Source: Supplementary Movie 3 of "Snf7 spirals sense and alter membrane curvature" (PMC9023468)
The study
The authors use high-speed atomic force microscopy (HS-AFM) to film purified budding yeast Snf7 assembling on artificial lipid bilayers (DOPC/DOPS 6:4). They compare flat, nanopatterned and soft supports. There are no cells.

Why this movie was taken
It follows Snf7 assemblies on a flat, rigid supported bilayer under crowded conditions, as a companion to experiments on undulated supports. There is no fluorescent marker: HS-AFM scans a fine tip over the surface and records height, and by usual AFM convention brighter means higher (no colour scale is printed). Rings and spirals are Snf7 filaments. The three panels appear to show the same area: left, single frames with the clock; middle, labelled ave(3s); right, labelled ave(9s), apparently running time averages. The clock runs from 0 to 368 s over 185 frames, about 2 s per frame. Scale bar 100 nm. The exact support material and Snf7 concentration are not stated for this movie. Horizontal streaks are probably scan noise.

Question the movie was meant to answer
Does a Snf7 spiral change in size or shape over time, and if so, where along the spiral and how fast?

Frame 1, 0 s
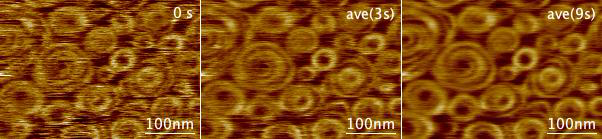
Snf7 is the main filament-forming subunit of yeast ESCRT-III, the machinery that constricts and cuts membrane necks from the inside, for example when vesicles bud into endosomes. Each soluble monomer opens, binds acidic lipids (here DOPS) and polymerises, and the flexible filament curls into rings and spirals. Earlier work proposed that these spirals act like springs: the filament prefers a certain curvature, so the inner turns would be bent too tightly and the outer turns too little. Only Snf7 is named here, so without Vps4 and ATP any remodelling would have to come from polymerisation, filament sliding, elastic relaxation or neighbours pressing on one another. The movie asks whether a spiral changes, and whether this happens at its rim, among its turns or at its centre.

Assembly is already well advanced at 0 s. Rings and spirals cover most of the bilayer, some touching, with low patches of probably bare membrane between them. The largest complete spiral, roughly 120 nm across, has several nested turns around a small low centre. The close-up shows a simpler ring, about 45 nm wide, still bordered by open membrane. The turns sharpen in the averages, so the filaments mostly hold their positions over several seconds, although averaging would hide faster motion.

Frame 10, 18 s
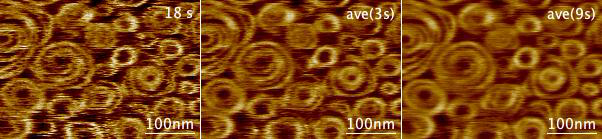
The large spiral holds its footprint over these 18 s: its rim stays about 120-130 nm across, its low centre remains open, and it neither gains nor loses a clear turn. If elastic stress is stored in its turns, it is not visibly released on this timescale, probably because lateral contacts between turns, membrane binding and crowded neighbours hold the filament in place. The turns become easier to separate, with a low gap inside the outermost strand on one side, but the whole scan sharpens too, so this is not evidence that they have loosened.

The small ring and the oval assembly bordering the large spiral are less settled. Their outlines vary from scan to scan and are blurrier in the latest 9 s average, which could reflect small filament movements or scan noise. Tiny rings also stand out better between the larger assemblies; new nucleation is possible, but some were already faintly present, so improved resolution may suffice.

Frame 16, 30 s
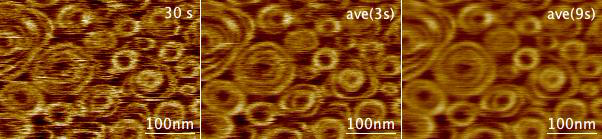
The Snf7 assemblies remodel locally while the large spiral keeps its open centre and, until the last scans, its footprint; around 28-30 s its edge facing the small ring below just begins to move outward. Between that spiral and its small bright neighbour lies a tiny Snf7 ring or hook, roughly 25-30 nm across and touching the neighbour. It is sharpest at about 20-26 s, was already faintly present in earlier scans, and is barely resolved at 28-30 s. A structure that comes and goes like this is probably a short filament held by few lipid and neighbour contacts, swinging or wobbling faster than the tip can follow, so its fading is not good evidence that it detached. The bright ring stays, now with a cleaner, rounder edge.

The oval assembly keeps a low centre, but its outline shifts between scans and settles into a more elongated form, clearer in both averages by 30 s. This favours real flexing of its loosely packed outer strand, perhaps under pressure from neighbours. So far, small or loosely held filaments rearrange within seconds, whereas the large multi-turn spiral has only started to change at one edge.

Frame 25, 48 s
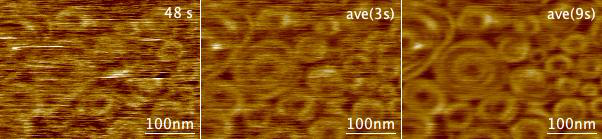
The large Snf7 spiral starts to grow at its periphery, and then its smaller neighbours are abruptly rearranged. From about 28-36 s the strand along the spiral's lower edge separates as a distinct outer turn and the rim there moves out by roughly 10 nm, while the ring just below retreats by about the same amount. An outer filament end is probably lengthening along the rim and pushing that ring away, although sliding of existing filament could also free this strand. The rest of the rim barely moves, so the spiral is still about 125 nm long.

Beside it, the bright ring and its neighbour with a raised centre persist through 46 s. By 48 s the averages no longer show that pair: a broader, filled assembly lies near their former gap, with several small rings beyond it. The left-hand spiral, the ring at the lower left and the ring at the far lower right all stay within a few nanometres of their places, so this is a local event, not a jump of the scanned area. Whole assemblies probably slid or detached, freeing membrane beside the spiral. The scans become streaky just then, so the tip may have pushed weakly anchored filaments. The tiny hook, seen again from 32 s, goes with this change.

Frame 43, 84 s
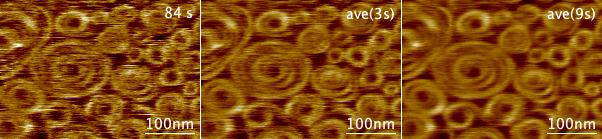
The large Snf7 spiral expands into the membrane its neighbours have vacated. Most of the move is early: by about 60 s its core has slid roughly 20 nm toward the compact assembly and the rim on that side has advanced about as far, while the left-hand spiral and the lower-left ring stay put. By 84 s the outer turns follow an oval of about 155 by 115 nm, compared with about 125 by 110 nm at 30 s, with three or four strands separable on the side facing the compact assembly. The visible filament is about a quarter longer than at the start, roughly 0.65 against 0.52 µm, so filament has probably been added at the rim, although sliding contributes to the early jump and poor scans at 48-56 s hide its exact course. The innermost turns surround a small, off-centre hole that neither closes nor widens clearly, so nothing suggests growth there.

The compact neighbour, a blurred filled patch at 48 s, now shows curved strands around a raised part and is probably a small spiral. Tiny rings near it persist from about 54 s, with outlines that vary between scans; one looks more sharply closed by 84 s. Close packing probably limits their movement.

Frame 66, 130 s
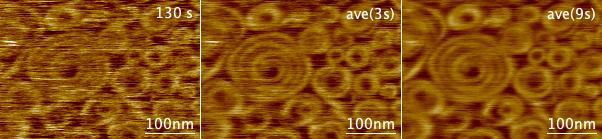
The large Snf7 spiral gains an outer strand while the compact assembly beside it opens. Around 94-100 s an additional strand appears outside the existing turns on the spiral's upper left flank. The strands inside it keep their distance from the centre, and two strands become three across the upper flank by 116-130 s. This is addition at the periphery rather than stretching of turns already there: a filament end probably lengthened along the rim, or a strand of the touching left-hand spiral joined it, since that spiral's outer arm pulls back at the same moment. The spiral becomes rounder, about 165 by 130 nm, and the ring above it shifts away, perhaps pushed. The spring idea would not predict this, because outer turns that are bent too little should contract as they relax (PMC6806514). Its centre stays open, with no sign of growth there.

The compact assembly is still filled, with a raised part, at 92 s; a low centre appears around 100 s, recurs in most later scans and broadens by 122 s, and both averages show an open ring, roughly 55 nm across, by 130 s. Its rim stays in place, so its interior was emptied: inner turns probably depolymerised, detached or slid outward into the rim, although the tip may have removed loosely bound protein.

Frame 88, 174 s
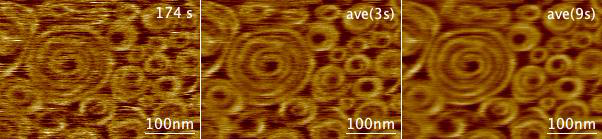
The large Snf7 spiral adds more filament at its rim and reaches about four strands from centre to edge. At about 158-162 s its core shifts by roughly 10 nm toward the open ring above, which fades around 160 s. By 168-174 s an extra outer strand runs along the upper flank in the vacated space, and the spiral is nearly round, about 180 by 155 nm. Strands stay roughly 15-20 nm apart, and the visible filament has lengthened from about 0.85 to 1.15 µm since 130 s. New subunits at an outer filament end explain this best, perhaps with filament taken over from the displaced ring. The rings at the lower left and far lower right hold position, so whole-scan drift is unlikely, but tip forces could have helped shift the core. The centre stays small and open, so growth is not happening there.

The compact Snf7 assembly that emptied earlier now refills, while another neighbour stays open. Its centre is low at 138 s, partly raised by 144 s and narrower by 152 s; from about 160 s it holds an inner coil around a small hole, within an unmoved rim. New subunits probably extended an inner end, or filament slid back inward. Its opening at 130 s was therefore part of a reversible exchange. The blurred assembly at the large spiral's upper right shoulder resolves into an open ring and sits slightly farther out.

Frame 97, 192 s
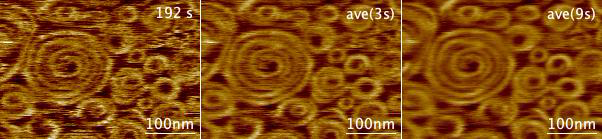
The large Snf7 spiral pauses in its growth: it stays about 180 by 150 nm, with about four strands from centre to rim and no clear turn gained or lost over 18 s. An outer filament end has now probably run against neighbours, or free Snf7 is being added too slowly to see; the movie cannot tell these apart. Its flattened upper edge looks slightly rounder, and the innermost strand curls around the off-centre hole more distinctly, but this hole neither closes nor opens steadily, so growth at the inner end is unproven.

The ring at the spiral's lower left changes more. It moves roughly 10 nm away while the spiral's centre stays put, and the patch of probably bare membrane between them and the left-hand spiral becomes broader and sharper, especially from 186 s. The ring may have slid across the bilayer or reshaped, although tip drag could contribute. The refilled compact assembly keeps its inner coil, so that refilling was not just a momentary fluctuation.

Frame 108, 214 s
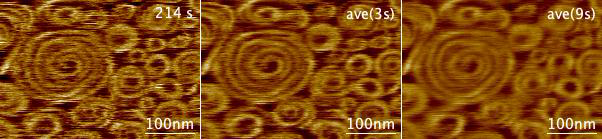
The large Snf7 spiral resumes growth, now on the flank facing the left-hand spiral. Around 200-206 s an additional outer strand appears there, crossing what was a low triangular patch of probably bare membrane, and by 214 s the spiral measures about 195 by 150 nm. The strands inside it stay about 68 and 86 nm from the centre, and the opposite rim also holds, so the flank advances by gaining a strand, not by stretching or unbending its existing turns. A filament end probably lengthened along the rim, or a strand of the adjacent left-hand spiral joined it; the movie does not show which. The triangular patch shifts about 15-20 nm the same way and the ring at the lower left also retreats, so the new strand may push neighbours aside or fill space they vacate, with tip drag possible. The central hole stays small and open. The pause at 192 s was therefore temporary.

The ring at the upper right shoulder broadens and its low centre becomes shallower, perhaps through inner filament growth or sliding. The compact assembly still keeps a small central hole.

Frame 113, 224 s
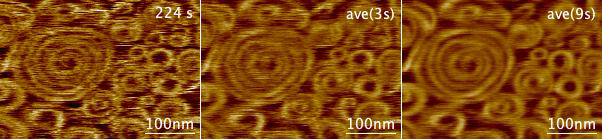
The large Snf7 spiral settles again after its step toward the left-hand spiral. It stays about 195 by 150 nm, and no turn is clearly gained or lost. Single scans become noisier, yet the turns sharpen in the 9 s average, so the filaments are probably holding position after the recent addition. Growth therefore looks stepwise: a strand is added at the rim where neighbours leave room, then the rim stalls against the next contacts. The off-centre hole stays small and open, with no sign of steady growth at the inner end.

The ring at its upper right shoulder is low-centred at 216 s but shallower and narrower by 222-224 s, continuing the earlier trend. Subunits may be extending an inner end, or filament may be sliding inward, though the change is only slightly larger than scan-to-scan variation. A tiny ring, about 20-25 nm across, becomes distinct in the gap just below. A faint outline was already present at 214 s, so it more likely became steadier or better resolved than newly nucleated.

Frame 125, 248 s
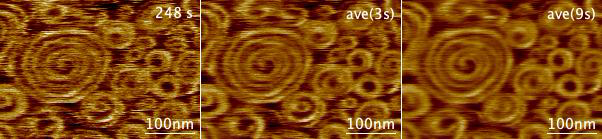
The large Snf7 spiral holds its outer size at about 195 by 150 nm over these 24 s, so the expansion that stepped forward around 200-214 s stays stalled, probably against its crowded neighbours. Its core becomes more readable: from about 232 s the averages trace the innermost strand as a free inner end curling around a comma-shaped low centre, most distinctly by 244-248 s. Inner turns may be loosening slightly, but steadier imaging could explain much of this, and neither growth nor loss at that end is clear.

Smaller neighbours keep changing. The assembly below the large spiral's lower right gains a clearer, slightly wider rim, with a raised part inside from about 236 s, perhaps through outer filament growth or sliding.

Correction: the upper right shoulder ring regains a distinct low centre by about 240 s, so its earlier narrowing was not steady inward filling, but a reversible rearrangement or scan-to-scan variation.

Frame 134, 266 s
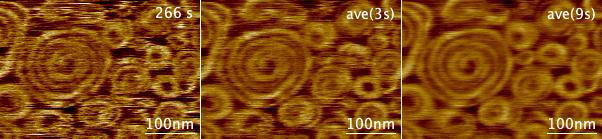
The left-hand Snf7 spiral now rearranges against the large one, which stays close to 195 by 150 nm with no clear turn gained or lost. From about 252-260 s, the left-hand spiral's facing strands become traceable as a long, gently S-shaped bundle that follows the large spiral's flank down to the patch of probably bare membrane. Such bending away from a simple arc suggests that contact can override the filament's preferred curvature, supporting crowding as a brake on the large spiral's expansion. Lateral movement or better resolution of these strands could contribute.

The assembly below the large spiral's lower right fills and blurs around 254-260 s, then appears as a smaller, rounder ring slightly farther left by 266 s. Its recently widened rim was therefore not lasting growth; outer filament may have detached or slid inward. The open hook at the lower left, distinct at 254 s, becomes indistinct, perhaps through movement or scan noise. The large spiral's inner end still curls around its low centre, without steady growth.

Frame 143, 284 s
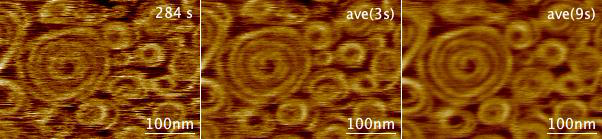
The small Snf7 assemblies on the side away from the left-hand spiral rearrange again, while the large spiral neither spreads nor clearly gains or loses a turn. An open ring keeps its wide low centre until about 278 s; by 280-284 s it is narrower, lies roughly 10 nm nearer the compact assembly, and fades in the 9 s average. Meanwhile the compact assembly loses its round coil outline and shows a low crescent, as the probably bare membrane above it broadens. These touching filaments are probably sliding or bending together and exchanging space, although detachment, tip drag and scan noise could contribute.

The large spiral's inner end keeps curling around its comma-shaped centre without advancing or retreating. The smaller ring below it stays round and open, so that reshaping lasted.

Correction: a small ring with a low centre re-emerges where the lower-left hook had become indistinct, so that filament was probably mobile or poorly resolved rather than lost.

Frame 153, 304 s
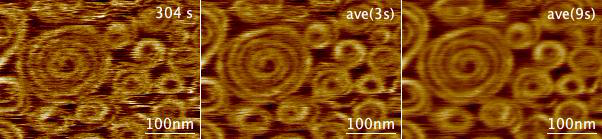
The small Snf7 assemblies re-sort into cleaner, separated rings, while the large spiral keeps roughly its size and turn number. The open ring that was fading at 284 s returns by about 290-294 s as a closed rim, about 45 nm across, around a steady low centre. The compact assembly beside it regains a rounded, nested outline in the averages, and a compact patch of probably bare membrane persists between them and the bright ring above. Its earlier crescent was therefore a temporary deformation, not disassembly. Filaments probably slid into less strained contacts, though tip drag could help.

The tiny ring between the bright ring and the upper right shoulder ring, still traceable around 288 s, is replaced by low membrane from 298 s. It may have detached or joined the bright ring, whose rim looks slightly broader and lies about 10 nm farther from the compact assembly.

The large spiral's turns look more evenly spaced, perhaps from steadier imaging; its inner end shows no clear growth. Freed space nearby has not visibly restarted its expansion.

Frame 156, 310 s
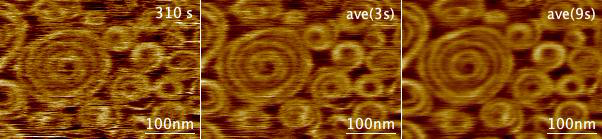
The Snf7 assembly below the large spiral rearranges from an open ring into a fuller, slightly wider one, while the spiral stays close to 195 by 150 nm with no clear turn gained or lost. At 304-306 s this assembly still has a low centre and a raised flank on its right. By 308-310 s the centre has largely filled, and both averages show the raised flank as a short strand inside a rounder outer rim, roughly 75 nm across. Filament probably slid inward while an outer strand bowed out, or subunits were added; scan streaks make the exact timing uncertain. A similar raised part inside a wide rim appeared around 236-248 s.

Correction: the open ring noted at 284 s was therefore not a lasting reshaping, but one state of a recurring exchange.

The compact assembly keeps its nested outline and the bare patch beside it persists, so that re-sorted arrangement is holding. The large spiral's inner end still curls around its small low centre without steady growth.

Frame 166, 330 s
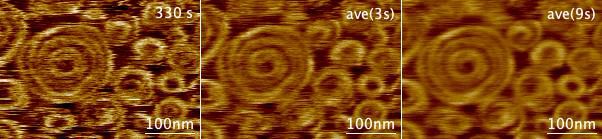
The compact Snf7 assembly beside the large spiral opens again, repeating its earlier cycle. At 310-314 s its nested coil surrounds only a small hole; from about 320 s a wider low centre recurs within a largely unmoved rim, and the 9 s average shows a more open ring by 330 s. Inner filament probably slid into the rim or lost subunits, although a raised part inside the latest scan suggests that some remains. The return of this state argues for repeated exchange between coil and ring rather than a one-way release of stress; tip forces could assist it.

The large spiral keeps its outer size but becomes slightly rounder. From about 324 s wider gaps separate some of its turns, most clearly around the inner coil, and persist in the 9 s average. Its turns may be redistributing or loosening without rim expansion, though blur prevents a reliable turn count. The assembly below it loses its distinct inner strand after about 320 s, through rearrangement or scan noise.

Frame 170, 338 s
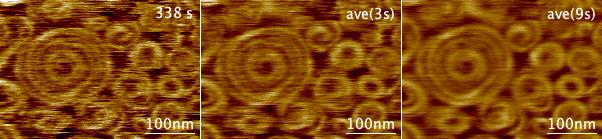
The large Snf7 spiral holds its size, about 195 by 150 nm, with no clear turn gained or lost, while smaller assemblies keep shifting between states. The assembly below it regains a short raised strand inside a wider, rounder rim, visible in the 9 s average from about 332 s and persisting to 338 s. Filament has probably slid back inward, a third appearance of this form, which favours a reversible exchange. The compact assembly varies between an open ring and a small-holed coil from scan to scan, so its opening at 330 s has not stabilised.

The left-hand spiral's facing strands fade by about 336 s, leaving low, probably bare membrane near the large spiral's flank; they may have withdrawn or detached, although the scans are streaky. The large spiral has not visibly moved into that space. Gaps around its inner coil remain in the 9 s average, and its centre stays open.

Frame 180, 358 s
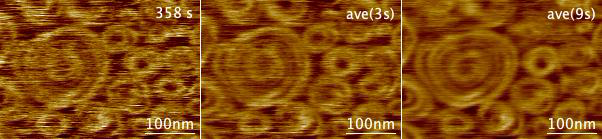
The bright Snf7 ring between the shoulder ring and the compact assembly reshapes and slides, while the large spiral keeps roughly its size. At 342-354 s its flank facing the large spiral stands out as unusually high, with the low centre lying close against it. By 358 s this high flank is gone, and the ring is rounder, with a smaller hole, about 15-20 nm nearer the compact assembly. The large spiral's centre barely moves, so whole-scan drift explains little of this. Filament probably crowded or briefly overlapped on one side, then redistributed around the rim as the ring slid, though tip drag could contribute.

In the large spiral, the low centre and the gaps around the inner coil become shallower in the 9 s average from about 352 s. Inward filling is possible, but scans are noisier, and the outer strands blur too. The assembly below keeps its raised inner part throughout, so this state now lasts about 20 s, while the open ring beyond the compact assembly fades, probably through movement or noise.

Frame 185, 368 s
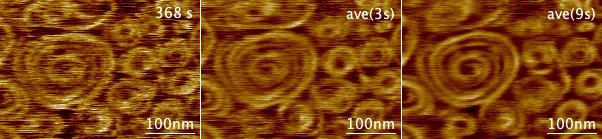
The large Snf7 spiral ends the movie with more turns than it began with. It is still about 195 by 150 nm, with three to four strands from centre to rim against about two and a half at the start, so it has lengthened rather than unwound. Its growth has nearly stalled since 214 s. Around 362 s its flank facing the bright ring edges outward by about 10-15 nm and its core shifts the same way, so the coil has probably slid slightly rather than grown. In the final 9 s averages the turns sharpen and the inner end again curls around an open, comma-shaped centre. These averages combine each scan with the following ones and so reach past the last single scan, but they make the shallower centre at 358 s more likely noise than inward filling.

The bright ring keeps a low centre in single scans, but looks broader and shallower by 368 s. Its break-up in the 9 s average from 364 s mostly reflects scans beyond the end of the movie, where it is probably deforming, perhaps pressed by the spiral. Two open rings on the far side re-emerge, one beyond the compact assembly, so that one had not been lost.

Since 0 s this spiral has widened from about 125 by 105 nm, in steps at its outer flanks, as extra outer strands appeared around an open centre. Filament added at the periphery explains this best; sliding, strands taken over from neighbours and tip forces may contribute.

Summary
Snf7 monomers bind acidic lipids and polymerise into flexible filaments that curl into rings and spirals. Earlier work proposed that these spirals store elastic stress. Here assembly is already dense at 0 s, and no Vps4 is named to remodel it. The main event is growth of the large spiral at its periphery, from about 125 by 105 nm at 0 s to 195 by 150 nm by 214 s. Its lower rim moves out from about 28-36 s. At 46-50 s small neighbours beside it are abruptly rearranged, while the left-hand spiral and other bystanders stay in place, and the spiral expands into the freed space. Outer strands then appear around 94-100 s, by 168-174 s and around 200-206 s, after which growth stalls. The strands crossed from centre to rim rise from about 2.3 to 3.8 while their spacing stays near 15-20 nm and the centre stays open. Smaller assemblies instead switch between states: the compact one empties around 100-130 s, refills by 160-174 s and reopens around 320-330 s.

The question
The movie answers it: the spiral changes in size and shape, at its outer edge. Its long axis gains about 70 nm and its short axis about 45 nm in 214 s, or 0.2-0.3 nm/s on average, in steps rather than steadily. The visible filament lengthens from roughly 0.5 µm at the start to 0.65 µm at 84 s and 1.15 µm by 174 s, then stays at about 1.0-1.2 µm (compare 0, 84, 174 and 310 s). The hole neither closes nor opens steadily, so no growth is seen at the inner end. Strands inside a new outer one keep their distance from the centre, as on the left flank across 200-206 s, so the rim advances by addition rather than by unbending of existing turns. Blur makes the lengths approximate. The movie does not show whether each strand came from soluble subunits or from a neighbouring filament that joined, and tip forces may have helped some steps.

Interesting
1. The widening is the opposite of what the spring model predicts for outer turns, which are bent too little and should contract as they relax (PMC6806514). Between about 90 and 175 s the visible filament gains nearly 6 nm/s; at the 3 nm repeat of a Snf7 protofilament (PMC4720517), this is about two subunits per second if one end of a single protofilament grew. Confidence is good in peripheral addition, low in the rate. Repeating with and without free Snf7 would separate polymerisation from capture of neighbouring filament.

2. Compact assemblies switch repeatedly between coil and open ring within a nearly fixed rim, suggesting that two states are close in energy. Confidence is moderate that it is reversible, low on mechanism. Washing out free Snf7 would distinguish sliding from subunit exchange, and varying tip force would test for tip-driven switching.

3. Neighbours seem to gate growth: the spiral expands where space opens (46-60 s, 158-174 s), and the left-hand spiral's strands follow its flank in an S-shaped bundle (252-266 s). Yet freed space at 298-304 s and 336-338 s did not promptly restart growth. Crowding may be only one brake, alongside depletion of free Snf7 or capped filament ends. Confidence is low to moderate. Comparing sparse and crowded bilayers, or adding Snf7 late, would test this.

